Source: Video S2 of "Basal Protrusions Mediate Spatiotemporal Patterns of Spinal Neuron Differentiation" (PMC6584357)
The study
The authors label a few cells in the spinal cord of living, anaesthetised zebrafish embryos and film them by confocal microscopy as they become neurons, to follow how their shape changes and how differentiation is patterned along the cord.

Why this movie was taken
It follows one differentiating spinal neuron to examine how its axon starts. The embryo is apparently wild type, between about 18 and 42 h post fertilization. Mosaic mRNA injection labels membranes with membrane-GFP (green) and nuclei with H2B-RFP (shown magenta). The blue background is not explained. Lateral view, dorsal to top, single panel; the neuron is seen through the chevron-shaped myotome. In the first frame, the two long processes are what the authors call basal protrusions; a shorter third one points towards the apical surface. Each frame is a maximum projection of a confocal stack. The printed clock runs from 0 to 364 min, about 7 min per frame. Scale bar 10 µm.

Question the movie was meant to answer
How do the neuron's processes change over time, and from where does its axon arise?

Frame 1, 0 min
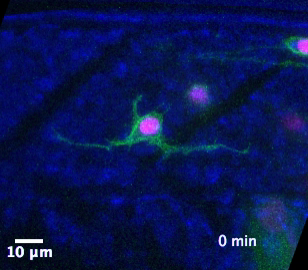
The subject is a newborn neuron in the zebrafish spinal cord, at the point where it stops being part of a neuroepithelium and becomes a polarized cell. Neural progenitors span the cord from the apical surface at the midline to the basal surface at its outer edge. A differentiating cell typically moves its body basally, extends protrusions rostrally and caudally along the basal surface, detaches apically and eventually builds one axon. In other work these basal protrusions are microtubule-based and carry Delta, which delays differentiation of cells within reach (PMC7550624). The rule that microtubules stabilize the one process chosen as axon comes from cultured neurons and need not hold here. Membrane-GFP reveals every process, and H2B-RFP marks the nucleus. Because few cells are labelled, each process can be traced to its owner.

This cell is already well into that transition. Its compact body, about 10 µm across, sends two basal protrusions in opposite directions along the head–tail axis, each roughly 30 µm long and hugging a similar level just ventral to the soma. Short spurs near their bases suggest active membrane. The third process, about 10 µm, points towards the apical surface and may be a remnant of the apical attachment. The nucleus is round and intact, with no sign of division.

The arms are nearly matched, so no axon is evident yet. One arm could become the axon, or both could be transient and the axon arise elsewhere; a single frame cannot say.

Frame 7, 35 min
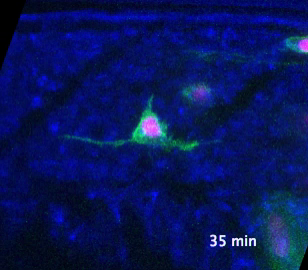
The neuron is dismantling one of its two basal protrusions. The arm on the side of the large, dorsal labelled neuron falls from about 30 to 20 µm, almost all between 7 and 21 min at roughly 1 µm/min, then stalls. Its proximal half thickens into a stubby, membrane-GFP-rich segment, ending at 35 min in only a faint filament that regrows a few µm. Active retraction, in which probably actomyosin contracts and distal microtubules are lost, would pool membrane this way; drift out of the imaged volume would not.

The opposite arm wavers, shortening by 28 min and partly recovering, so it is slightly shorter overall. This asymmetry does not yet make it the axon, since both arms could still be temporary.

The soma also draws in: the gap between it and the arm bases closes, leaving a triangular body tapering into the apical process. A short spur on its shoulder shrinks back after 14 min, suggesting exploratory, actin-based activity. No growth cone is evident yet.

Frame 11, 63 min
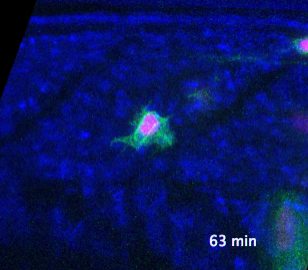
The neuron now dismantles its second basal protrusion as well, so neither of the original arms has simply elongated into an axon. The arm opposite the dorsal labelled neuron keeps its length until 42 min. Its distal end thins by 49 min, and it then collapses to under 10 µm by 63 min, at roughly 1 µm/min. That resembles the first arm's rate, so both probably use the same machinery: microtubule loss with actomyosin pulling. The first arm's thick remnant is meanwhile drawn into the soma, leaving a broad lobe.

The apical process shortens too, and by 63 min only short spikes remain there. This fits the loss of an apical remnant, although a projection cannot show true detachment. Fine filopodia around the soma show that actin protrusion continues, so the cell is remodelling rather than shutting down. The nucleus elongates and tilts but stays intact, with no sign of division or death.

An axon could still grow from either arm's old site or from somewhere new.

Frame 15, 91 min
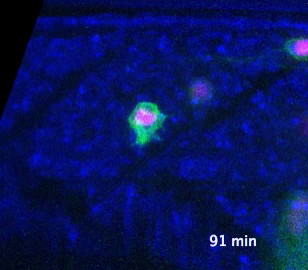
The neuron has now cleared away both basal protrusions, leaving a nearly process-free cell before any axon appears. The remnant of the second arm shrinks to a short point by 70 min. The lobe left by the first arm then sends out a thin process about 5 µm long, which peaks near 77 min, frays at 84 min and is nearly gone by 91 min. This failed regrowth suggests that actin can still push out membrane there, but microtubules probably do not stabilize it. The short spikes on the apical-facing side rise around 70 min and are also lost.

The soma meanwhile rounds up dorsally around an intact nucleus, and its broad ventral base narrows into a single membrane-GFP-rich lobe by 91 min. Cytoplasm and membrane are therefore concentrated ventral to the nucleus. The lobe could be an early axon site, or simply the last of the retracted arms; only sustained outgrowth from it would tell these apart.

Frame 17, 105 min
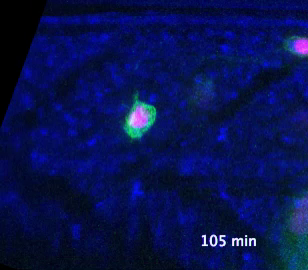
The neuron reaches its most compact form so far, passing through a brief burst of surface blebbing. At 98 min it bears a smooth, rounded bulge about 4 µm wide facing the dorsal labelled neuron, and a ring-like profile on its opposite ventral flank. Both are outlined by membrane-GFP and exclude H2B-RFP. By 105 min they have gone, leaving a smooth oval soma. This probably reflects actomyosin squeezing a cortex loaded with membrane from the retracted arms, though the ring could be a large internal vesicle. The nucleus neither condenses nor fragments, so this does not look like apoptosis.

The ventral lobe breaks up at 98 min and is absorbed by 105 min, weakening the idea that it was an early axon site. Meanwhile a thin dorsal process appears and persists, reaching about 4 µm, probably near where the apical process was. It resembles earlier transient filopodia, so calling it an axon would be premature.

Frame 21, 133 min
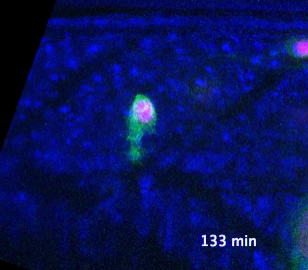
The neuron has broken its symmetry and now sends a single process ventrally, the best axon candidate so far. At 112 min the whole soma sits about 3 µm further ventrally than at 105 min and still explores several directions, with two short dorsal horns and fine ventral filopodia. The horns give way by 119 min to a smooth, nucleus-free dorsal bulge, so the earlier dorsal process was not an axon. A ventral spike appears at 119 min, thickens at 126 min and becomes a roughly 10 µm process by 133 min. Its tip is broad, ragged and rich in membrane-GFP, resembling a growth cone.

The nucleus moves about 4 µm dorsally into the bulge between 126 and 133 min, undoing the earlier ventral shift, so part of the process's apparent length comes from the soma shifting away. The tip itself also advances, by 2–3 µm.

This exploration followed by one ventral process fits other work on zebrafish spinal neurons, where F-actin collects at the basal, ventral side of the soma beforehand, laminin helps place the site, and a nascent axon about 10 µm long can form without detectable microtubules (PMC9638849). Actin is therefore the likelier driver here, with microtubules probably widening and stabilizing the shaft; neither is labelled. The ventral pole is now a plausible axon site, although its earlier lobe was reabsorbed. Sustained growth must confirm this.

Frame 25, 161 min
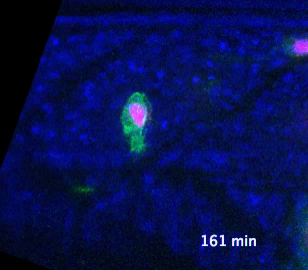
The neuron keeps its ventral process but does not extend it; its tip swings back and forth and ends about 3 µm short of where it was at 133 min. It narrows to a frayed, withdrawn point at 140 min, spreads again into a broad foot at 147 min and throws out fine side filopodia in opposite directions at 154 min. These are lost by 161 min, leaving a thick, blunt stump. The tip is probably sampling its surroundings by actin turnover. A pause of this kind is normal: nascent axons of zebrafish spinal neurons often wait about 20–30 min before growing on (PMC9638849), and this one has waited 28 min. Persistence for about 40 min sets the process apart from the earlier, short-lived spikes.

The soma broadens into the base of the process, shortening its free part. The nucleus becomes narrower and pointed towards the process, perhaps from cytoskeletal pulling. A nucleus-free cap of cytoplasm remains dorsally; in other work the centrosome and Golgi lie on the side opposite the new axon (PMC9638849), so this cap may hold them.

A separate membrane-GFP-labelled patch appears faintly about 10 µm ventral to the tip from about 140 min, and by 161 min is a streak that has moved away along the cord at roughly 0.4 µm/min. With no visible link to this neuron, it is probably another cell's growing process.

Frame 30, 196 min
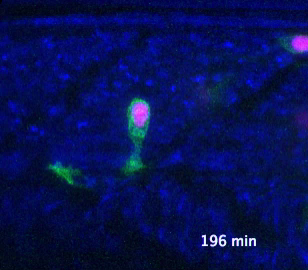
The neuron now resumes growth, turning its stalled ventral process into a likely axon with a distinct shaft and growth cone. The tip advances roughly 7 µm, first quickly regaining the ground lost during the pause by 168 min and then more slowly going beyond it, while the nucleus ends at nearly the same level. This is therefore true outgrowth rather than the soma moving away. Other zebrafish spinal axons likewise form a growth cone only after the initial pause (PMC9638849).

At 175 min the process throws filopodia to both sides; these are soon lost. By 189–196 min membrane-GFP concentrates in a spread tip with fine lateral points, and the region behind it narrows to a slim neck. The growth cone is probably advancing by actin protrusion and adhesion, while microtubules bundle and the cortex contracts behind it to form the shaft. The soma slims and the nucleus loses its pointed shape, perhaps as cytoskeletal pulling eases.

Growth from the ventral pole, long after both basal protrusions disappeared, strengthens the case for a new axon.

The separate ventral streak becomes a ragged structure that stops moving along the cord and turns dorsally, so it is probably a growth cone. Its very faint trailing strand runs back along the ventral cord towards the area beneath this neuron's tip. A commissural axon arriving from the other side would look like this, as zebrafish CoPA axons cross ventrally and then climb obliquely (PMC3507651), but the strand is too faint to exclude a link to this neuron.

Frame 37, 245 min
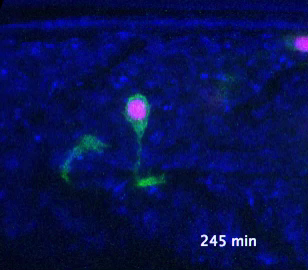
The neuron now turns its growing process through roughly a right angle, the kind of steering expected of a guided axon. From 196 to 217 min the growth cone rounds into a compact knot and creeps ventrally by a few µm, while the shaft behind it thins. By 231 min the tip has swung along the cord, towards the dorsal labelled neuron's side, forming a flat, membrane-GFP-rich foot about 10 µm long. It then holds its place to 245 min. Probably ventral cues near the floor plate trigger the turn, but midline crossing would run along the viewing axis, so this projection cannot show whether the axon crossed first.

The soma rounds up and tapers into the slim shaft, probably as membrane and cytoplasm feed the axon and microtubules bundle. Axon origin at the ventral pole, rather than from either basal protrusion, is now well supported.

The neighbouring growth cone climbs dorsally and bends towards this neuron, trailing a thickened stalk.

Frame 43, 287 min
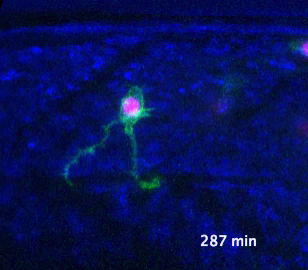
The presumed neighbouring growth cone now climbs to the neuron's soma and probably crosses over it, while the neuron's own axon makes no visible progress. The neighbour advances obliquely, as much along the cord as dorsally, at roughly 0.4 µm/min, throws out filopodia near the soma at 266 min, and overlaps it from 273 min. Behind it, the thick stalk narrows into a slender, slightly beaded axon, as expected when microtubules bundle behind an advancing cone. By 287 min membrane-GFP overlaps the lower nucleus and a fan of spikes emerges on the soma's far side. These are probably the passing cone's filopodia, though they could be new protrusions from the soma, which already bore a small spike there at 252 min. A projection cannot establish contact, and this later-arriving strand should not be read as a second axon of the neuron.

The axon's bent foot stays put, shortens slightly and loses about a quarter of its membrane-GFP brightness while the dorsal soma membrane stays steady. The growth cone may be pausing and giving up membrane, or its leading part may be growing along the viewing axis, for example into the midline, where this projection could not show advance. A ring-like swelling, perhaps a large vesicle, appears in its proximal shaft from 259 min. The ventral origin remains unchanged.

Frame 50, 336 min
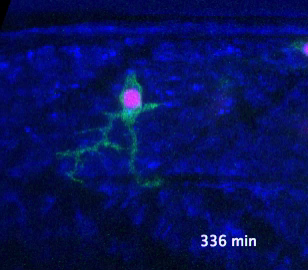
The neighbouring axon continues past the neuron's soma and begins to branch, while the neuron only maintains its own axon. By 315 min the spikes on the soma's far side have become a broad, membrane-GFP-rich tip nearly 10 µm out. This strengthens the view that they belonged to the passing growth cone, although a process from the soma is not excluded. The tip then narrows and probes with fine filopodia without further net advance.

Along the strand behind it, a side spur seen at 301 min is small again by 315 min. By 336 min several thin branches, some about 10 µm long, leave a kinked shaft. This looks like interstitial branching, probably from actin-rich filopodia, only some of which microtubules would later stabilize.

The neuron's axon keeps its ventral origin and bend, and its foot becomes thinner and dimmer without advancing. The ring-like swelling is gone by 301 min, so it was transient. The nucleus shifts about 3 µm dorsally and the soma tapers to a dorsal point, perhaps pulled or squeezed by surrounding tissue.

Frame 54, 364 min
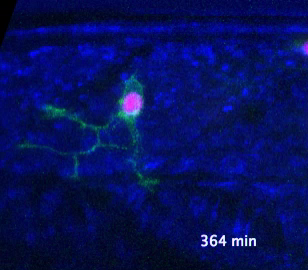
The neighbouring axon withdraws the tip that passed the neuron's soma and extends its branches, mostly on the side it came from, while the neuron simply maintains its axon. The far-side tip shrinks to a stub by 350 min and is gone by 364 min. Meanwhile an upper branch thickens by 343 min and moves its tip about 14 µm further from the soma, ending in a membrane-GFP-rich growth cone. A middle branch also lengthens as a slender process, whereas the lowest loses its splayed end. One thin branch grows the other way, towards the neuron's own axon: it reaches the shaft in projection from 343 to 357 min and ends just short of it at 364 min. It may have touched and probed the axon, but depth is hidden. Probably microtubules and membrane supply now favour a few branches. The strand's own soma is never visible and its trailing part can no longer be followed, so its identity stays unproven, and the far-side tip could instead have been a short-lived process of this neuron.

The neuron's axon keeps its ventral origin and turn, its foot remodelling without visible net advance. Over the movie, both basal protrusions retract before this axon emerges from the ventral pole, so neither directly becomes it. That matches zebrafish spinal neurons in other work, where the axon starts directly from the basal, ventral side of the soma (PMC9638849).

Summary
Newborn spinal neurons replace the shape of their epithelial past with a single axon. Actin probably pushes membrane out and actomyosin probably pulls it back; in other work on these neurons a nascent axon can form without detectable microtubules, which seem to widen and stabilize it (PMC9638849). At 0 min this neuron has two basal protrusions about 30 µm long, on opposite sides along the head–tail axis, and a short apical process. The first arm shortens mainly between 7 and 21 min and the second collapses between 49 and 63 min, both at roughly 1 µm/min. The apical process also shortens, and by 91 min only short spikes and a ventral lobe remain. The cell blebs briefly at 98 min and is smooth and oval by 105 min. A ventral spike appears at 119 min and becomes a process with a broad tip by 133 min. It stalls and shortens by about 3 µm until 161 min, a pause typical of these axons, then extends behind a likely growth cone, and its tip turns along the cord by 231 min. The neuron then maintains this axon without visible net extension to 364 min, while what is probably another cell's process climbs past and branches nearby.

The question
The neuron withdraws both basal protrusions and its apical process, then grows its axon as a new process from the ventral pole of the soma. For this cell, the movie answers clearly that neither arm elongates into the axon. The frames at 0, 35, 63 and 91–105 min show the arms being lost; those at 119–133, 196 and 231–245 min show the axon starting, growing and turning. Other zebrafish spinal neurons do the same, starting the axon from the basal, ventral side of the soma, where F-actin collects beforehand (PMC9638849). The precise origin is only partly answered here. Both arms also left the ventral side of the soma, so the axon could reuse a membrane domain marked by them, and a projection hides depth. It also hides growth along the viewing axis, so the late standstill may be only apparent. Axon identity rests on shape and persistence, without a molecular marker, and this is one cell.

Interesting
1. The arms are lost one after the other, about 30 min apart but at similar speeds. In other work such protrusions carry DeltaD, and a Notch reporter rises in cells within their reach (PMC7550624), so each retraction might release the cells on its own side at a different time. The order is certain for this cell, the consequence speculative. Imaging a Notch reporter on both sides, or cutting one arm by laser, would test this.

2. The nucleus moves about 4 µm dorsally into a nucleus-free bulge at 126–133 min, after the ventral spike has already appeared at the opposite pole. The move mostly undoes a ventral shift of about 3 µm at 105–112 min, so it may be simple wobble rather than polarity. The centrosome and Golgi of these neurons lie opposite the new axon (PMC9638849), and the bulge may hold them. I am fairly confident of the timing, not of the cause. Imaging centrosome and nucleus together, and perturbing myosin or nuclear anchoring, would test it.

3. A growth cone, probably a neighbour's, appears to overlap the soma from 273 min, loses its far-side tip by 364 min and branches mainly on the near side; one thin branch reaches this neuron's axon in projection at 343–357 min. Contact could trigger withdrawal and branching, but confidence is low because contact and ownership are unproven: its faint trailing strand leads back towards the area beneath this neuron's tip. It could be a commissural axon from the other side. Labelling the two cells differently, imaging through the full depth of the cord and ablating the soma would test this.

